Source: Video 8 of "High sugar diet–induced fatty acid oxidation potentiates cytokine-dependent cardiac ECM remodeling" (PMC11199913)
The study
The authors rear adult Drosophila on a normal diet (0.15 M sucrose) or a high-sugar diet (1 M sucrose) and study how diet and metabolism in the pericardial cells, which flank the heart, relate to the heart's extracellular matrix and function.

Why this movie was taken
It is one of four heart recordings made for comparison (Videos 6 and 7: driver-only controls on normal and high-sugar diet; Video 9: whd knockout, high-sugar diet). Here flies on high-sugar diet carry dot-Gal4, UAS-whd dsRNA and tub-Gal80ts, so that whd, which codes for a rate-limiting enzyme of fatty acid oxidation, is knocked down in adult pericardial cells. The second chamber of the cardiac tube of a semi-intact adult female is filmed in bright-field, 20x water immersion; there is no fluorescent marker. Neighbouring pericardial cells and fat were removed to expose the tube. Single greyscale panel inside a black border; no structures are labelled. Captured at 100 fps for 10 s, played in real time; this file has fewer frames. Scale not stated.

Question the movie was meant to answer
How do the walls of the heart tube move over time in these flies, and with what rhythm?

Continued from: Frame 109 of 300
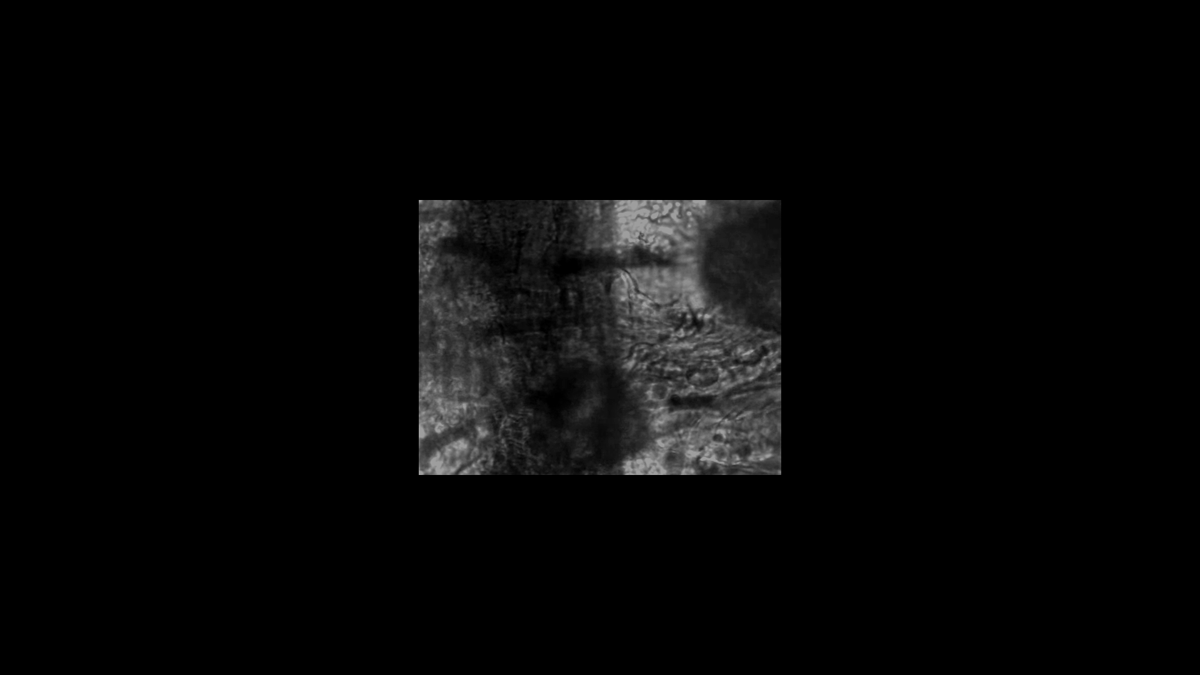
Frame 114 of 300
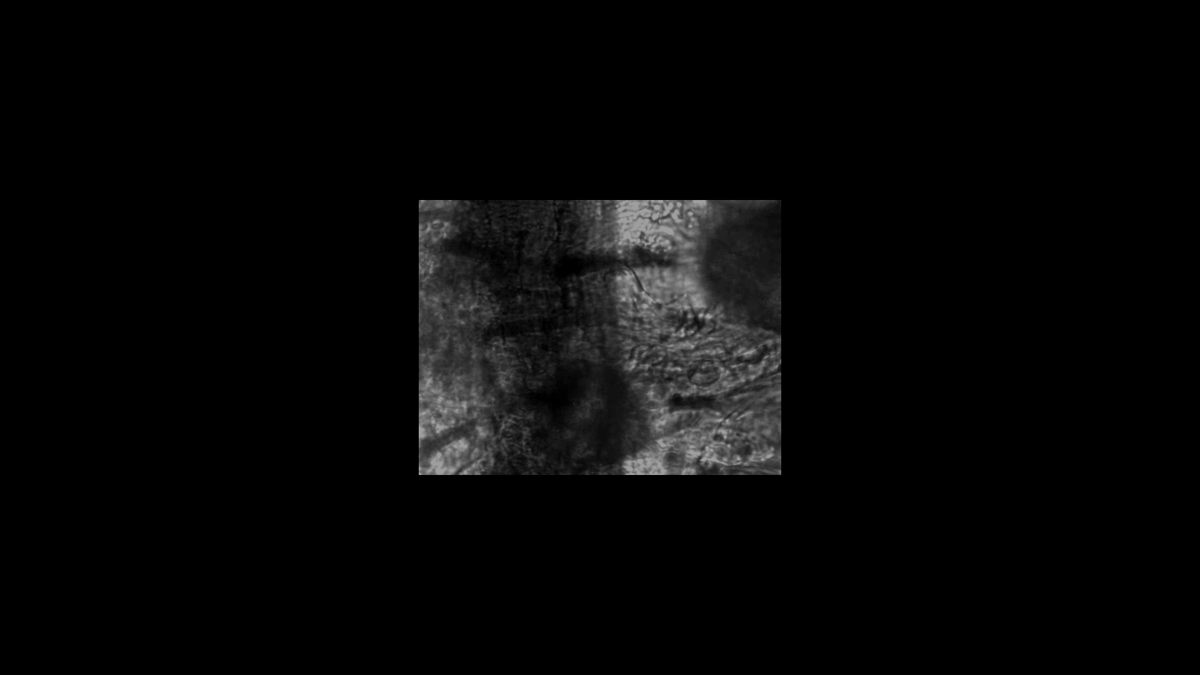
The heart still holds its contraction about 0.23 s after onset, so this systole outlasts the first one seen. At the same point in that beat (frame 16), the wall had returned and the round body was back; here the wall remains folded inward, with the dark creases and crowded strands beside it, and the far-side fibre is bent toward the midline.

The hold is not quite static. After little change from 109 to 110, the tissue shifts modestly at 111: the doubled fold becomes a single strand, a small round body fades, and fibres cross the oval body, which clears again by 112. The short dark bar barely moves, so this step is local, not a whole-preparation tug. It could be fibres settling under tension, slight partial relaxation or a small extra rise in force.

Cardiomyocyte calcium is probably staying high for longer than in the first beat. The contraction before this one, which began at 85, was held almost as long. Contraction length therefore varies between beats, though that cannot be attributed to whd knockdown from one fly.

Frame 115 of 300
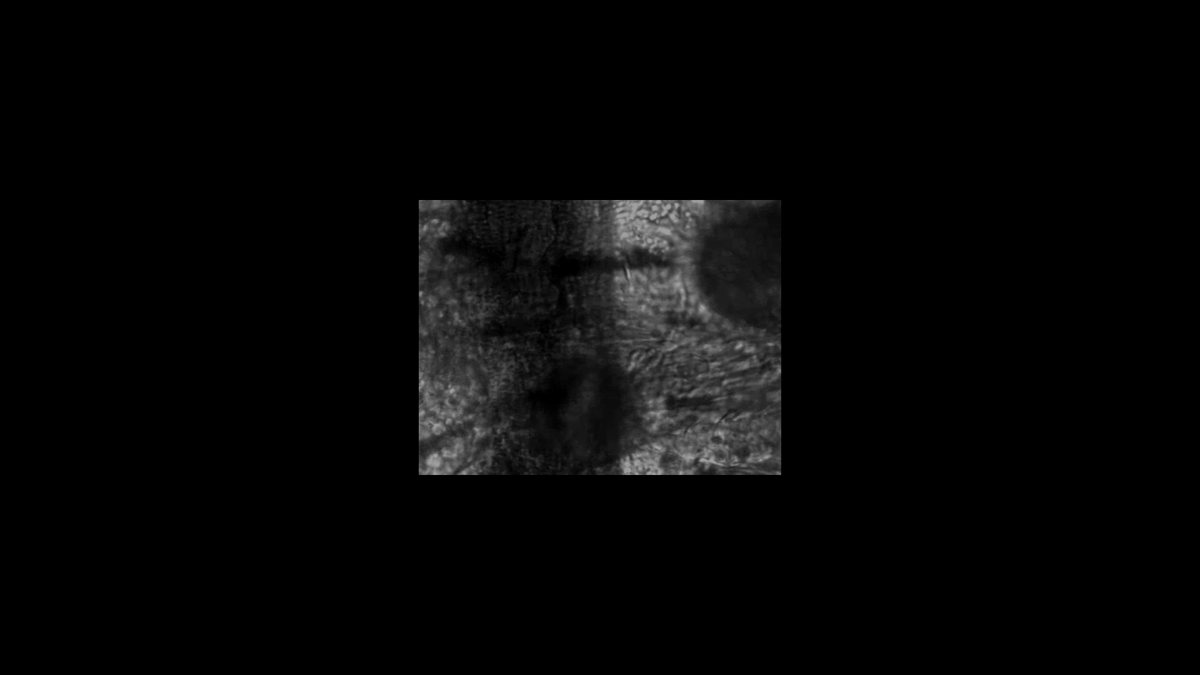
The heart now lets go, and much of the narrowing is undone within one 33 ms interval, about 0.27 s after onset. The inward-folded wall moves back out, leaving only the short lines seen at onset, and the striated sheet again fills the bright gap beside the dark bar. The dark creases blur away, the oval body loses its outline, and the crumpled strands draw out into straighter fibres along the tube. Fine straight fibres also appear next to the shaded band, as if slack longitudinal muscle were being pulled taut again. Cross-bridge force is probably collapsing as calcium falls, freeing stretched matrix and attached fibres to recoil.

The dark mass beside the tube slides back toward the stripe, so lengthwise recoil accompanies widening, and some fading is tissue leaving focus. Relaxation is incomplete, because the round body has not returned.

The beat that began at 85 had lost its fold at the same time after onset, so these two contractions match in length and both outlast the first.

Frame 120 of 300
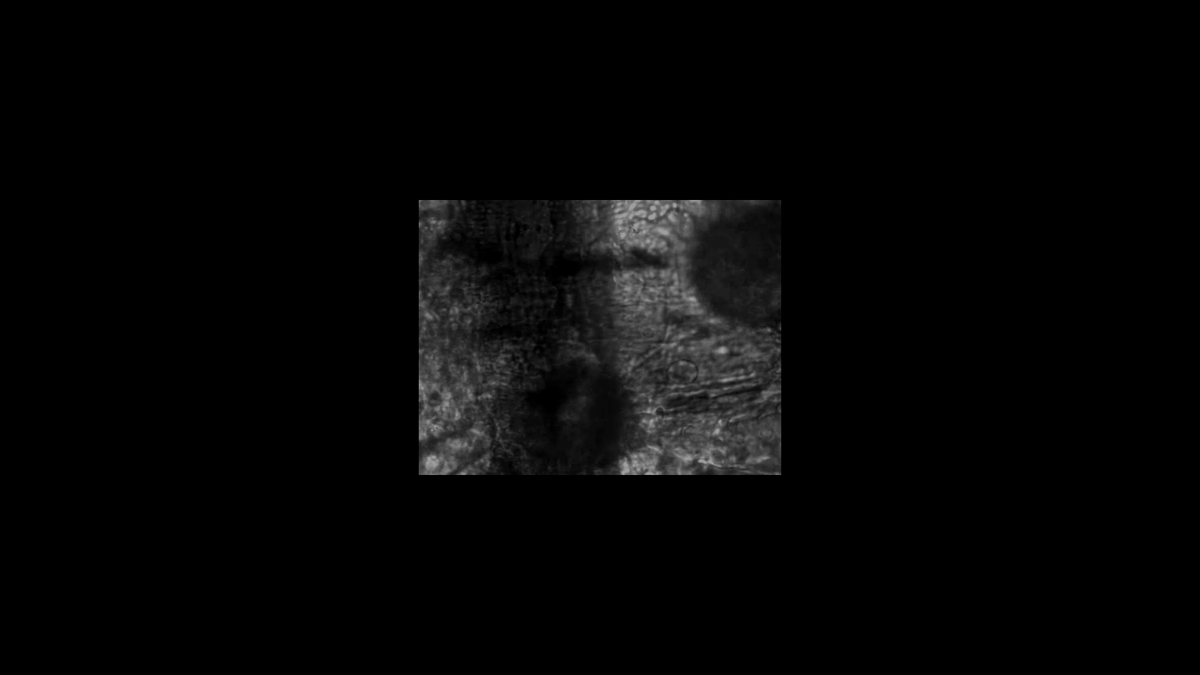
The heart completes its relaxation and returns to diastole. Most of the remaining recoil comes in the first 67 to 100 ms: the last curved strands flatten into fine lines along the tube, the fibres pull straight, and the round body reappears faintly at frame 116, then sharpens by 118. From 117 to 120 the two sides of the tube still creep apart by two or three percent of its width, so the chamber is refilling its resting outline. Frames 119 and 120 barely differ, so active force has probably decayed and stretched matrix and attached fibres are near their resting balance.

The round body and the dark mass also slide lengthwise toward the stripe, which moves less, so lengthwise recoil runs alongside widening.

From first release to near-rest takes about 130 ms, much like the unwinding in the first beat, whereas the round body returns roughly 70 ms later after onset. The difference therefore lies mainly in how long contraction was held, not in how fast the tissue recoiled. Onset to near-rest is about 0.37 s, close to the beat that began at 85.

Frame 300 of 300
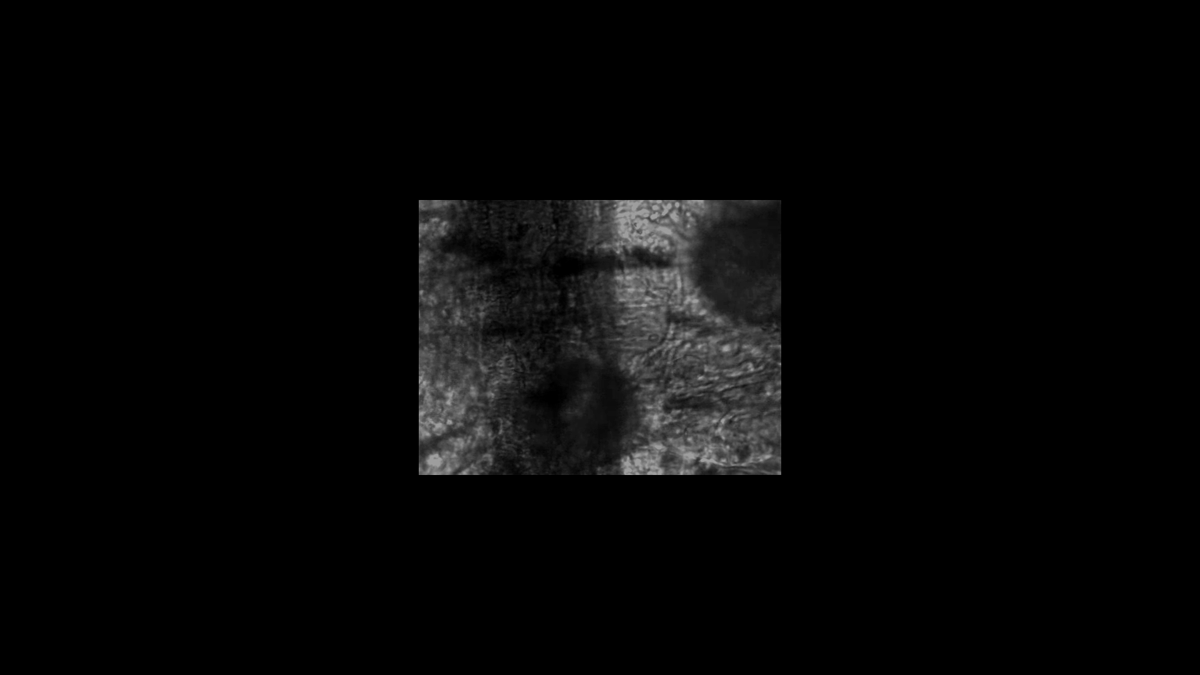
The heart keeps beating to the end of the recording and is caught partway through relaxation. Nine more contractions start near frames 130, 147, 170, 187, 209, 227, 249, 273 and 291, at intervals of about 0.6 to 0.8 s with no missed beat. Long and short contractions alternate from 107 to 227: tissue is displaced for about 0.33 s, then about 0.2 s, in turn. Short ones are followed by the next beat sooner, because the rest between stays near 0.4 s.

The contraction that starts at 249 is interrupted. The wall fold largely opens at 254, then re-forms by 256 before the final release, so force may have dipped and recovered, perhaps through a second depolarisation.

At 297 the wall is still folded inward. Within 100 ms the striated sheet fills out again and its lines run straight along the tube, as cross-bridge force probably collapses and matrix recoils. The round body is only faintly outlined, much as at 116, so recoil is incomplete. The wall movement itself persists without obvious failure, but diameter and any whd effect need measurement against controls.

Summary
The heart is a tube of coupled cardiomyocytes that narrows in systole and is reopened by relaxation, elastic matrix and attached fibres. The tube crosses the shaded tergite stripe at right angles; the long fibres extending from the stripe are probably ventral longitudinal muscle. The heart beats throughout the 10 s. In each contraction one wall folds inward within 33 to 67 ms, the long fibres crumple, the tube is drawn lengthwise, and everything then recoils to nearly the same resting arrangement.

There are 15 contractions, starting near frames 9, 27, 46, 64, 85, 107, 130, 147, 170, 187, 209, 227, 249, 273 and 291 (0.3 to 9.7 s). The first three are short, and many later ones longer. The final beat, held at 297, is still relaxing at 300.

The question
Largely answered for rhythm, partly for wall movement. Fourteen intervals average about 0.67 s, or 1.5 beats per second. Single intervals run from about 0.6 to 0.8 s, give or take a frame, with no long pause.

The clearer wall moves in by roughly a quarter of the tube's apparent resting width, holds, and returns; the far wall moves less and is harder to follow. Recoil carries the two sides apart and slides the tissue lengthwise. Focus changes and the hidden resting margin still prevent a full diameter or shortening value.

In single recordings by similar timing, the normal-diet control beats about every 0.49 s and very evenly, the high-sugar control about every 0.70 s and irregularly (roughly 0.5 to 0.9 s), and the whd knockout about every 0.61 s and fairly evenly. The knockdown fly lies between the two high-sugar recordings in both rate and regularity, but one fly per group cannot show an effect of whd.

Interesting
1. Long and short contractions alternate from frame 107 to 227 (tissue displaced for about 0.33 and 0.2 s), while the rest between stays near 0.4 s. Contraction length therefore sets most of the interval variation. This could be alternans in calcium handling or action potential duration. I am fairly sure of the pattern, not of its cause. Contraction length also varies in the high-sugar control, so the variation need not come from whd loss. Calcium imaging or intracellular recording over minutes, in all genotypes, would test it.

2. The contraction that starts at 249 partly releases at 254 and tightens again by 256. A second depolarisation is possible, as are uneven relaxation or a body-wall twitch. Confidence is moderate for the event and low for the cause; simultaneous voltage and wall recording would separate them.

3. Recoil has two phases, an abrupt release followed by slow creep over roughly 0.2 s, in which the sides of the tube separate by the last few percent of its width. This suggests viscoelastic matrix or fibres, with moderate confidence because the body wall also recoils. Stretch tests after collagenase treatment, or cutting the alary muscles, could locate the source.

